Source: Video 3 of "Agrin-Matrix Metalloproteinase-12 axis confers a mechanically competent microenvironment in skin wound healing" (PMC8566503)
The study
The authors ask what Agrin, an extracellular matrix proteoglycan, does in skin wound healing. They use mouse wounds, skin explants and cultured keratinocytes, and measure how cells move and pull on their substrate.

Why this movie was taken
It is one of a set comparing collective migration of HaCaT cells (a human epidermal keratinocyte line) given control siRNA, Agrin siRNA, or Agrin siRNA plus sAgrin, a recombinant C-terminal Agrin fragment. This one is Agrin siRNA plus 10 µg/ml sAgrin. Cells were grown around a hydrogel block on fibronectin-coated soft silicone; removing the block left a cell-free gap. Single panel: phase contrast in grey, with green arrows giving local velocity from particle image velocimetry (PIV); arrows can also be drawn where there are no cells. The methods give 10 min between images for 24 h at 20×, but no clock is printed and the time span of these 80 frames is not stated. Axes are labelled in µm, but the values look too large for the cells, so the scale is uncertain.

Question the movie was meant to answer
How does a sheet of Agrin-depleted keratinocytes given sAgrin move after the barrier is removed, in speed, direction and coordination?

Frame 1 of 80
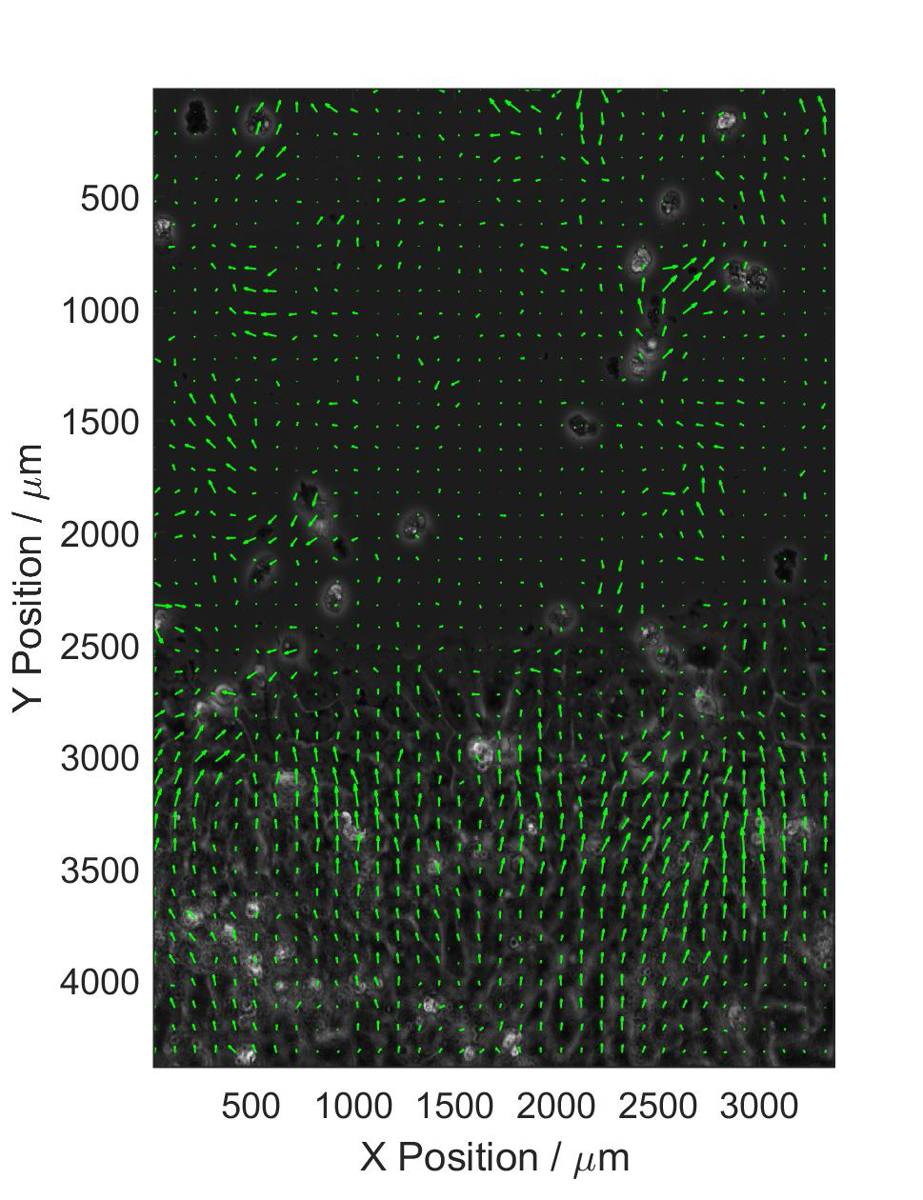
The sheet of HaCaT keratinocytes is already moving toward the space opened beside it. In epithelia like this, a free edge lets border cells extend actin-rich lamellipodia and grip fibronectin through integrins, while actomyosin and cadherin junctions pass the pull to followers, so that rows of cells move together. Agrin, a matrix proteoglycan that cells secrete, can signal through surface receptors and influence adhesion and contractility. Here siRNA has reduced the cells' own Agrin, and the soluble C-terminal fragment is supplied from outside. The test is whether that fragment supports fast, directed and coordinated migration, which needs the control and siRNA-only movies for comparison.

In this frame, velocities within the sheet point mostly straight into the gap and neighbours agree over many cell widths. They are largest in a band just behind the margin and weaken deeper in, as expected if motion started at the free edge and is spreading backward. Front cells are thin, spread and faint in phase contrast, and the margin is uneven. Some cells on the left flank veer sideways along it. The isolated round, refractile bodies in the gap are probably detached or dying cells, and the patchy vectors around them do not represent sheet migration.

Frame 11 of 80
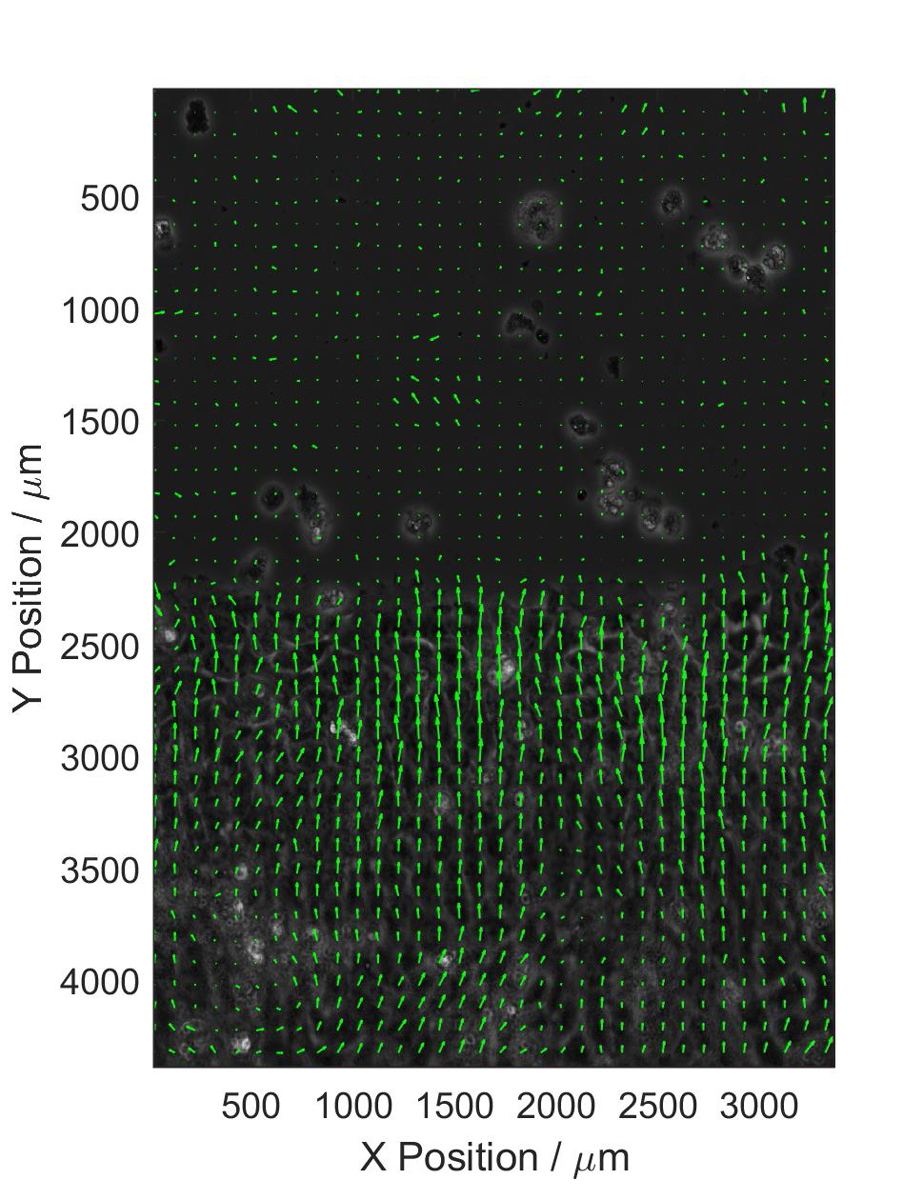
The sheet is advancing as a connected body, with followers keeping pace with the border cells. The margin has moved into the gap along its whole width and is more even. Refractile cells riding on the sheet well behind the margin have travelled about as far as the edge itself, while those deep on the left flank have moved much less. This gradient suggests that the tissue is being stretched toward the gap, probably by cell spreading and traction from the front.

Coordination was not steady. Flow weakened and turned oblique early on, then became straighter and stronger, first near the edge and later deeper in. A patch near the right side still veered briefly before realigning. Fast, parallel motion now reaches the margin and extends back in long columns, consistent with pulling forces passed through cell junctions, although PIV does not measure force. The sideways drift on the left flank was transient. sAgrin may support this coupling, but this movie alone cannot show that.

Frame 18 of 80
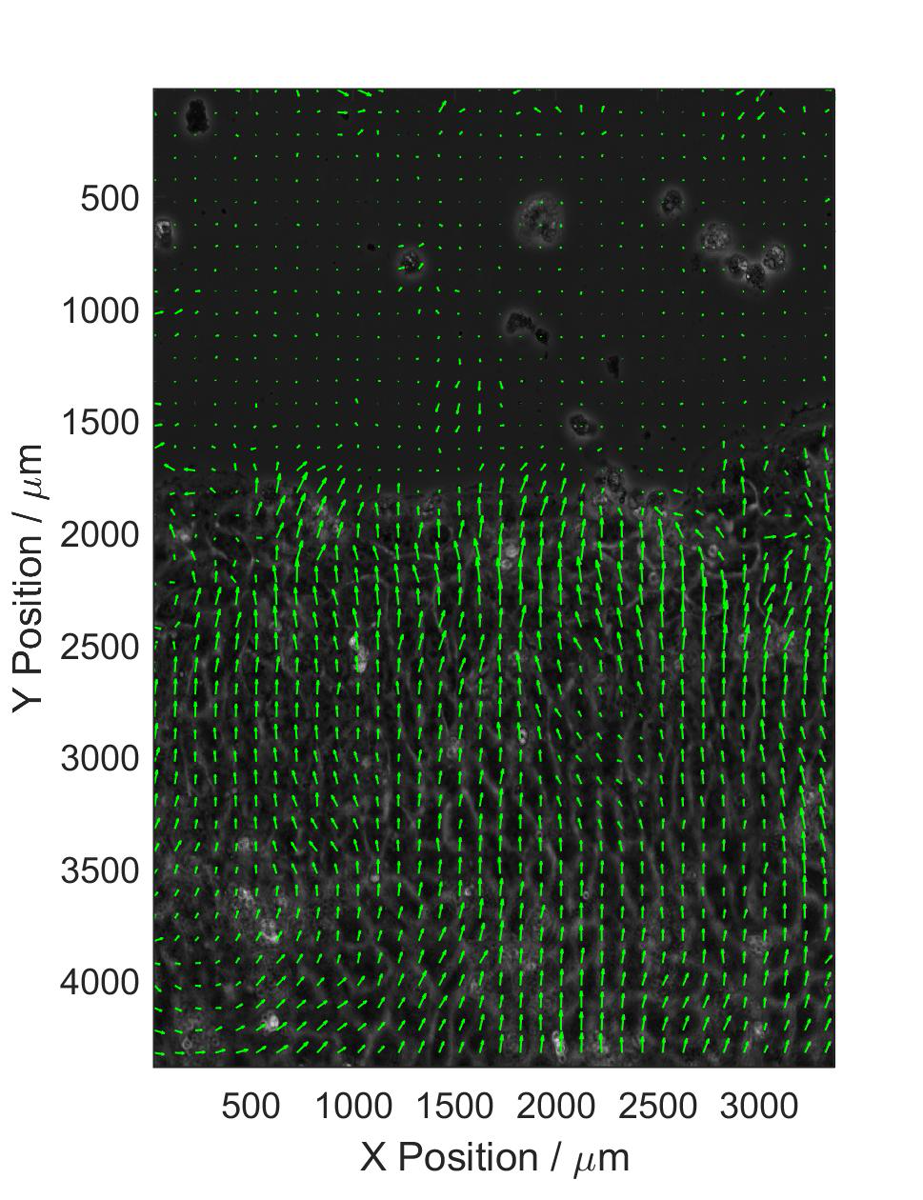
The sheet keeps closing the gap, and deeper cells are now joining the movement. In the rear centre and right, velocities are longer and straighter than before, so motion has probably spread backward as each row loosens, spreads and pulls on the next. The cell outlines elongated toward the gap in the middle of the sheet fit stretching along this axis. Recruitment is still incomplete: refractile cells near the front travelled several times farther than those deep on the left, where flow remains slow and oblique.

The margin is uneven again. On the right, thin, spread cells have pushed ahead of the centre, and velocities among them and at the left edge are short and mixed. These cells may be protruding and ruffling individually, like leader cells, although rapid shape change also weakens PIV tracking. The sheet has reached or overrun several rounded bodies that hardly moved beforehand, and the central front continues past them without stalling.

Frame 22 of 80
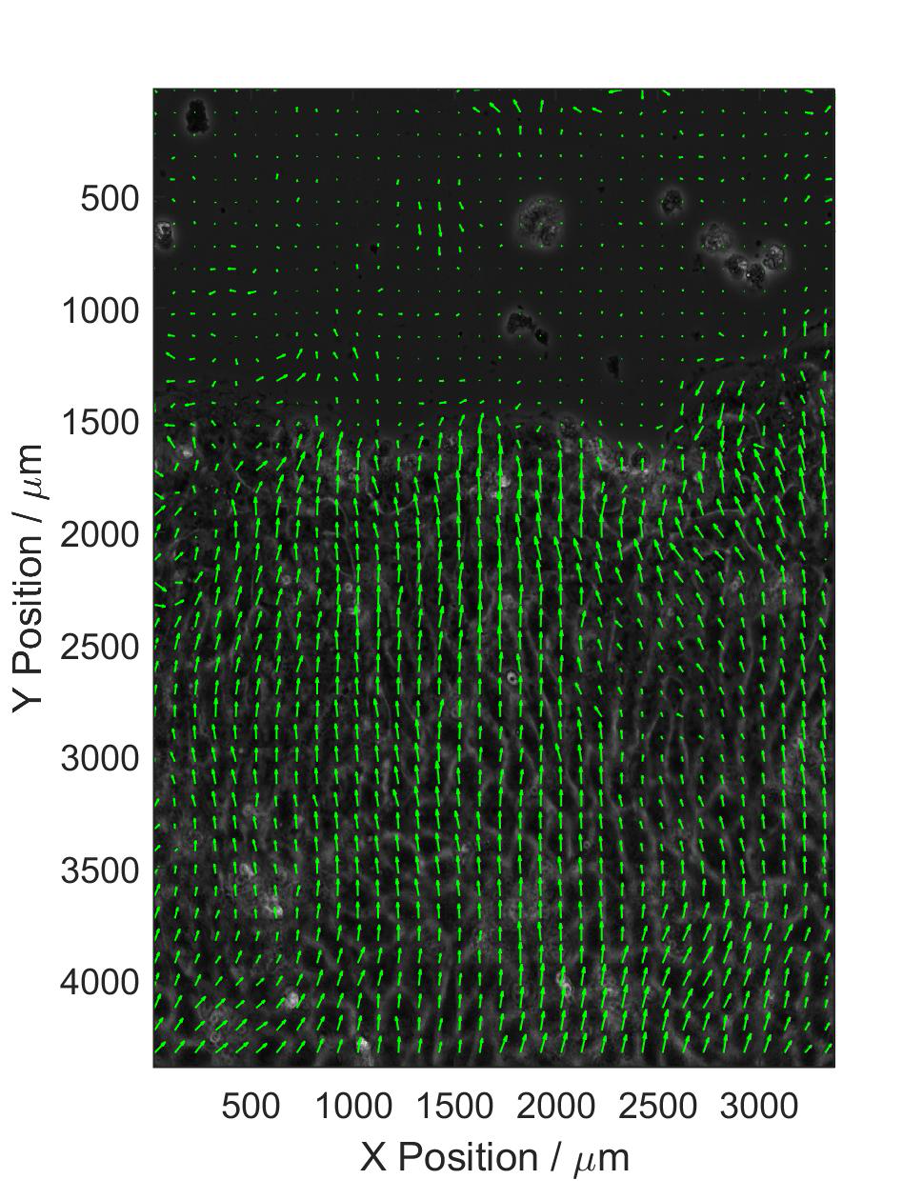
The sheet is now moving more like a single body, because deep cells in the centre have almost caught up with the front. Refractile cells far behind the central margin travelled nearly as far as those close to it, so the middle of the tissue is translating more than stretching. Deep cells on the left now flow more strongly and turn toward the gap, but still obliquely, and they cover less than half the distance.

The thin cells that led on the right have extended their lead. Their mixed velocities have become long and parallel, tilted toward the centre, as if followers had joined them and their polarity had aligned through junctions. Behind them, a patch of tissue slowed again, which probably lets it stretch.

Another rounded body stayed still until the margin reached it. One loose body drifted to the sheet far faster than the cells crawl, so vectors along its path are not migration.

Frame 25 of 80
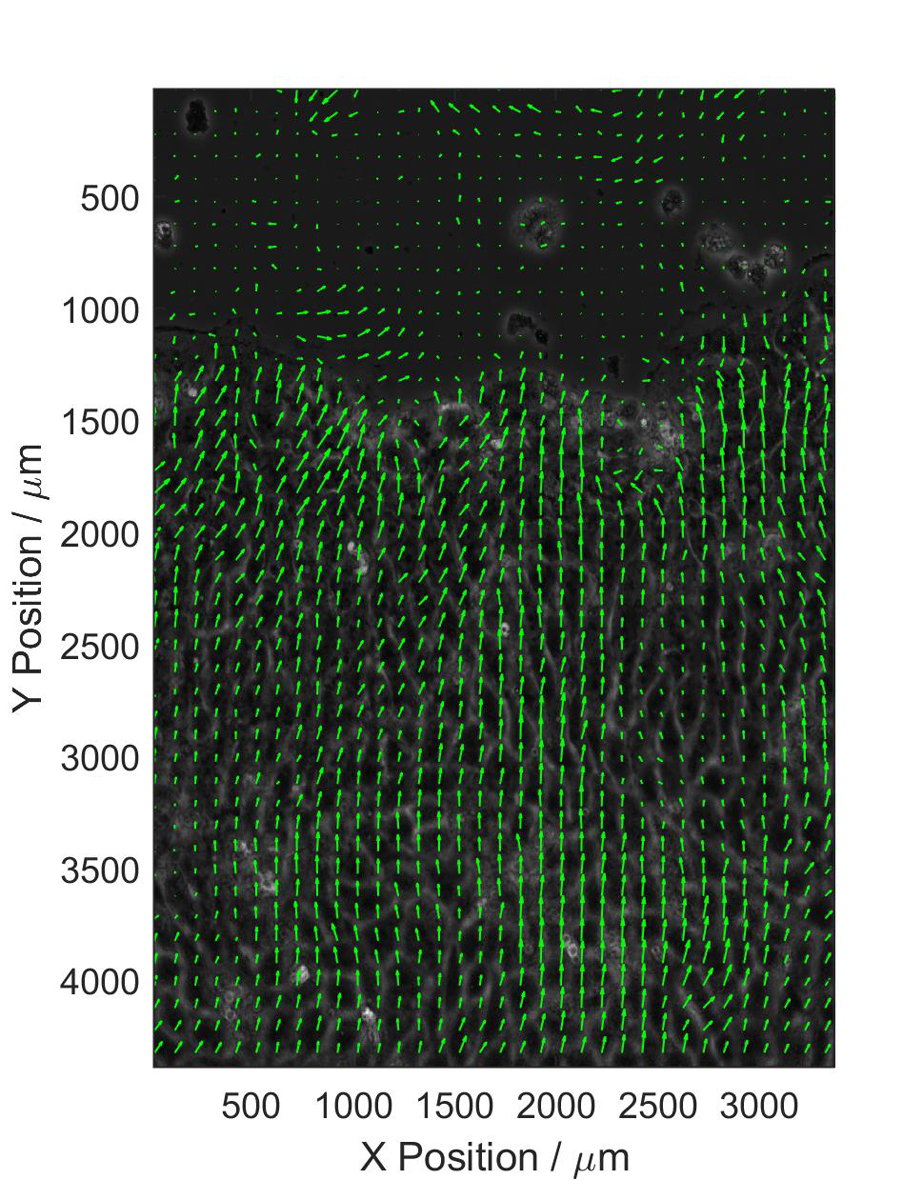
The flanks of the sheet now outrun the centre, so the front has become concave. On the left, the margin advanced about one and a half times as far as at mid-sheet. Thin cells lead there, and a refractile cell just behind them travelled more than twice as far as deep-left cells, so this flank is stretching as well as moving. The short, mixed velocities at its edge gave way to strong forward flow, which then tilted toward the lagging centre. That fits cells being drawn sideways through their junctions or toward open space, though guidance cannot be read from PIV.

The centre still translates almost as a unit, and deep-left cells have straightened their course and narrowed their deficit. Coordination fails locally. Flow became disordered where the fast left flank meets the centre, then realigned. Beside the right flank, a notch packed with phase-bright cells keeps slow, conflicting velocities, perhaps from crowding or shear between neighbours.

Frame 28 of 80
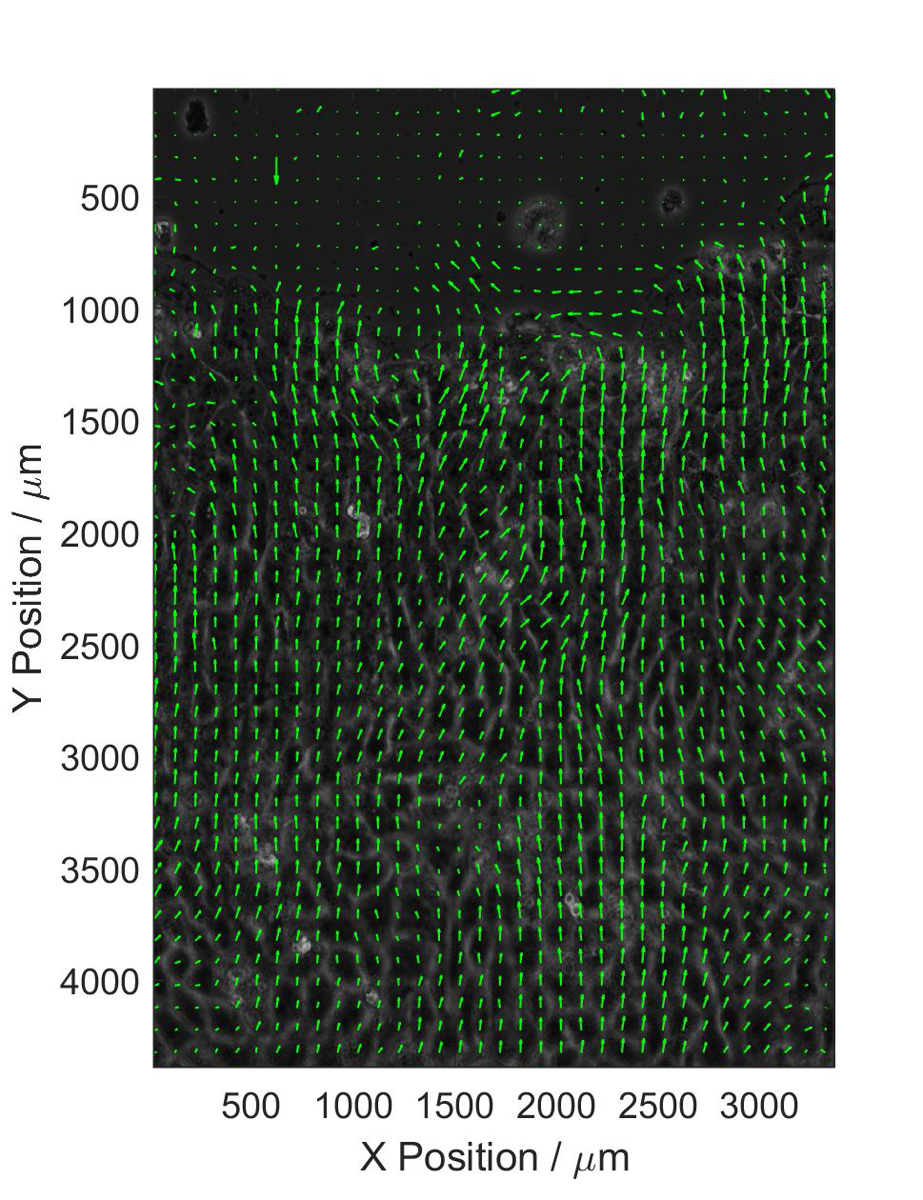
The centre of the sheet has recovered its pace, so the margin stays concave but is no longer deepening clearly. The crowded notch beside the right flank resolves: its slow, conflicting velocities persist briefly, then the phase-bright cells join a strong forward stream and the margin there moves outward. Neighbours probably repolarised together as space opened ahead and junctional pull resumed, so local loss of coordination is reversible. The front also covers a small stationary body beside the notch and spreads through the cluster ahead of the right flank.

Strain differs across the tissue. In the centre, deep refractile cells move almost as far as those near the front, whereas on the left a frontal cell travels about twice as far as deep ones, so that side is still stretching. Its tilt toward the centre has disappeared, and streams now diverge where left meets centre. Vectors at the left edge are short and mixed although the refractile cell there advances steadily, so PIV probably underestimates movement in these thin cells.

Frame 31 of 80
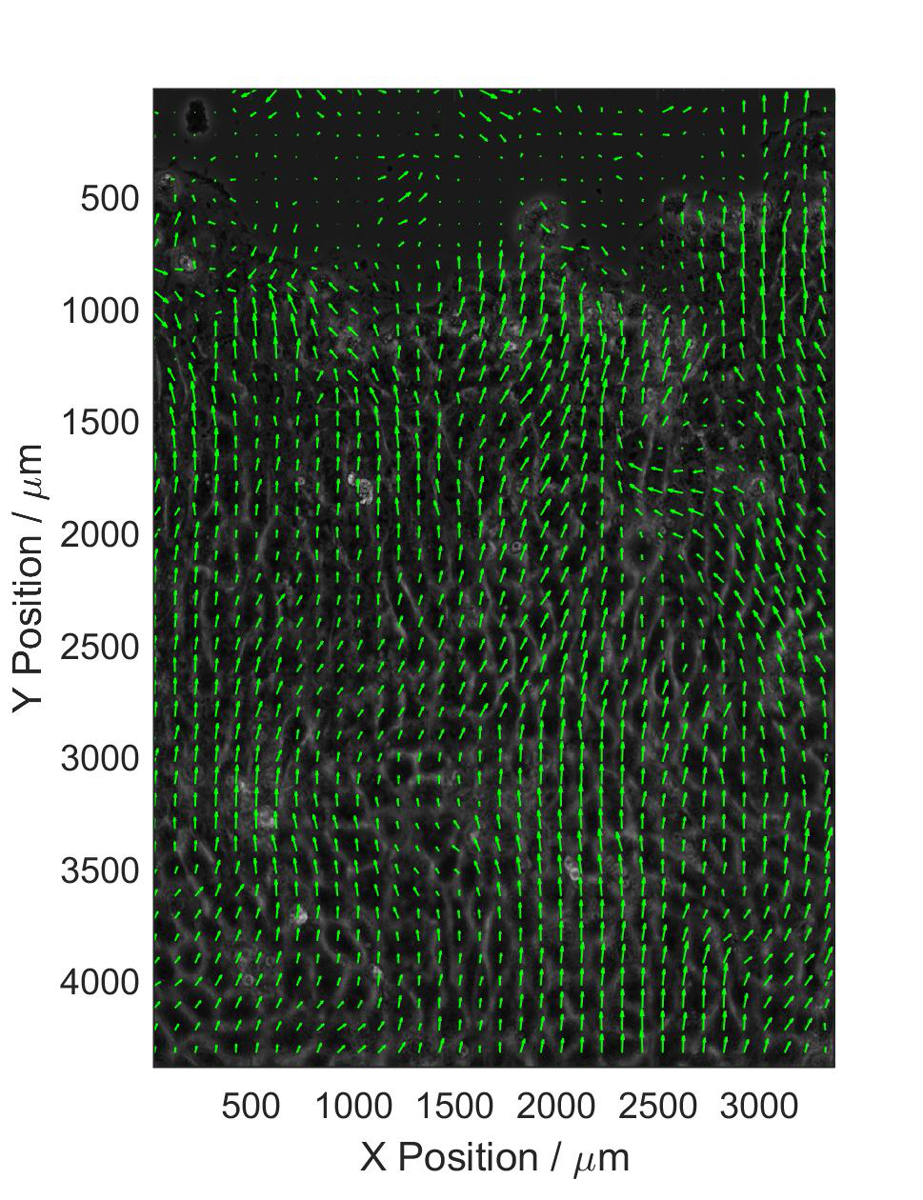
The sheet is now recruiting its rear almost evenly: refractile cells deep on the left cover about the same distance as those deep in the centre, so the old deficit there has nearly gone. The left flank still stretches, because a frontal cell travels about twice as far as deep ones, and its thin, spread margin again gains on the centre. PIV vectors there stay mixed and understate this advance.

Coordination now fails behind the right flank. Cells there turn toward the centre, first obliquely and then almost sideways, while the central stream tilts toward them, and a small patch between becomes nearly still. The flank's front moves forward about twice as far as a refractile cell behind this zone. Leading cells are probably drawing tissue out behind them, with neighbours pulled in sideways through junctions; crowding or poor tracking in thin cells could also contribute.

The right flank has reached a stationary rounded body, and the central front nears another.

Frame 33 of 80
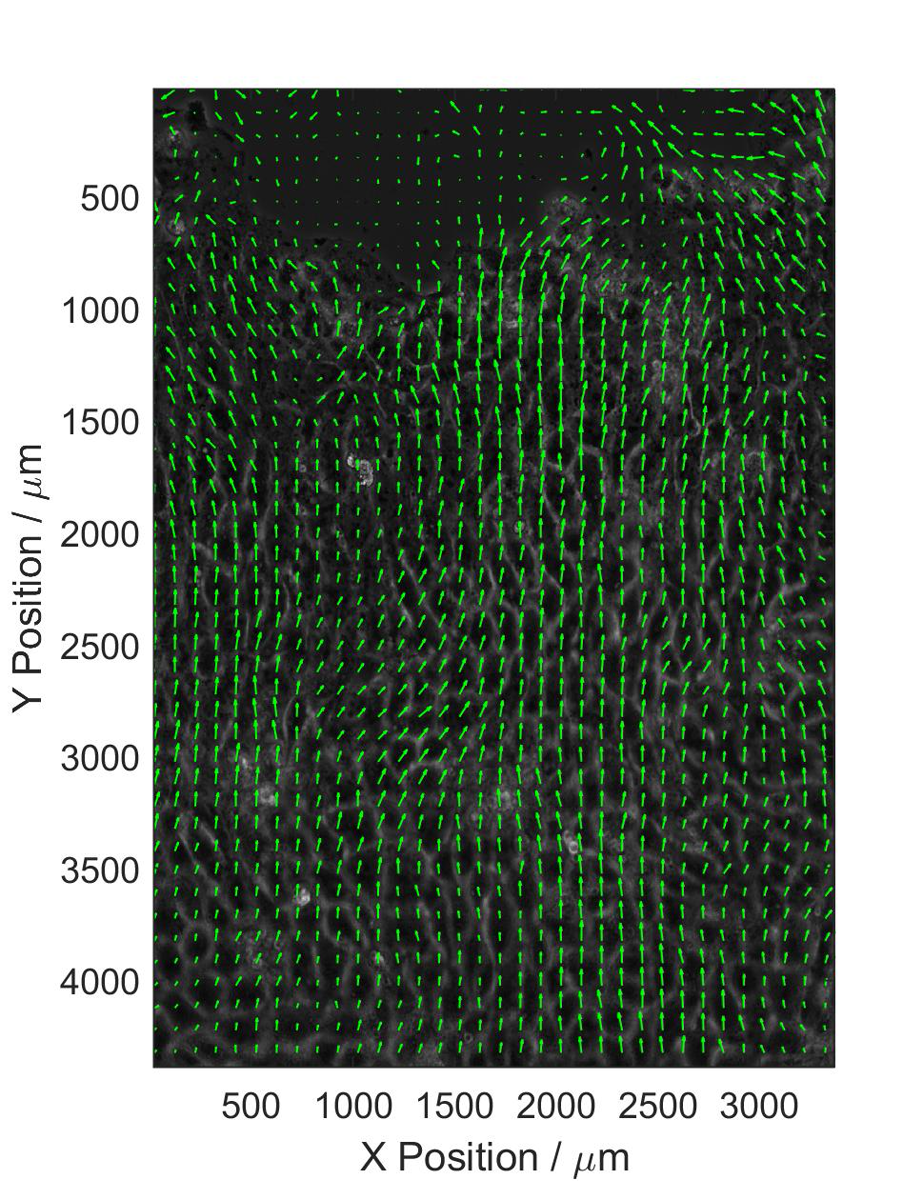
The sheet has repaired the loss of coordination behind the right flank almost as fast as it appeared. Cells that had been turning sideways there point forward again, the nearly still patch has gone, and a refractile cell behind it now advances nearly as far as phase-bright bodies at the flank's front. Such rapid realignment fits tissue still joined by junctions, although some of the sideways vectors may have been poor tracking.

Tilt has moved forward, to the leading part of the right flank, where vectors point strongly toward the centre. The phase-bright bodies there, which had lain still in the gap, are now carried along with the margin, mostly forward with a smaller shift toward the centre, so the border cells have probably stuck to them or are pushing them. Long lateral vectors in the empty gap are not migration. The central stream strengthens, and the rounded body at its front is displaced toward the right flank, probably by contact with the advancing cells.

The left flank still leads, reaching the stationary dark body, and its formerly mixed vectors now align obliquely away from the centre. Between these diverging streams, cells move slowly. A refractile cell there travels no farther than deep ones, so stretching is local.

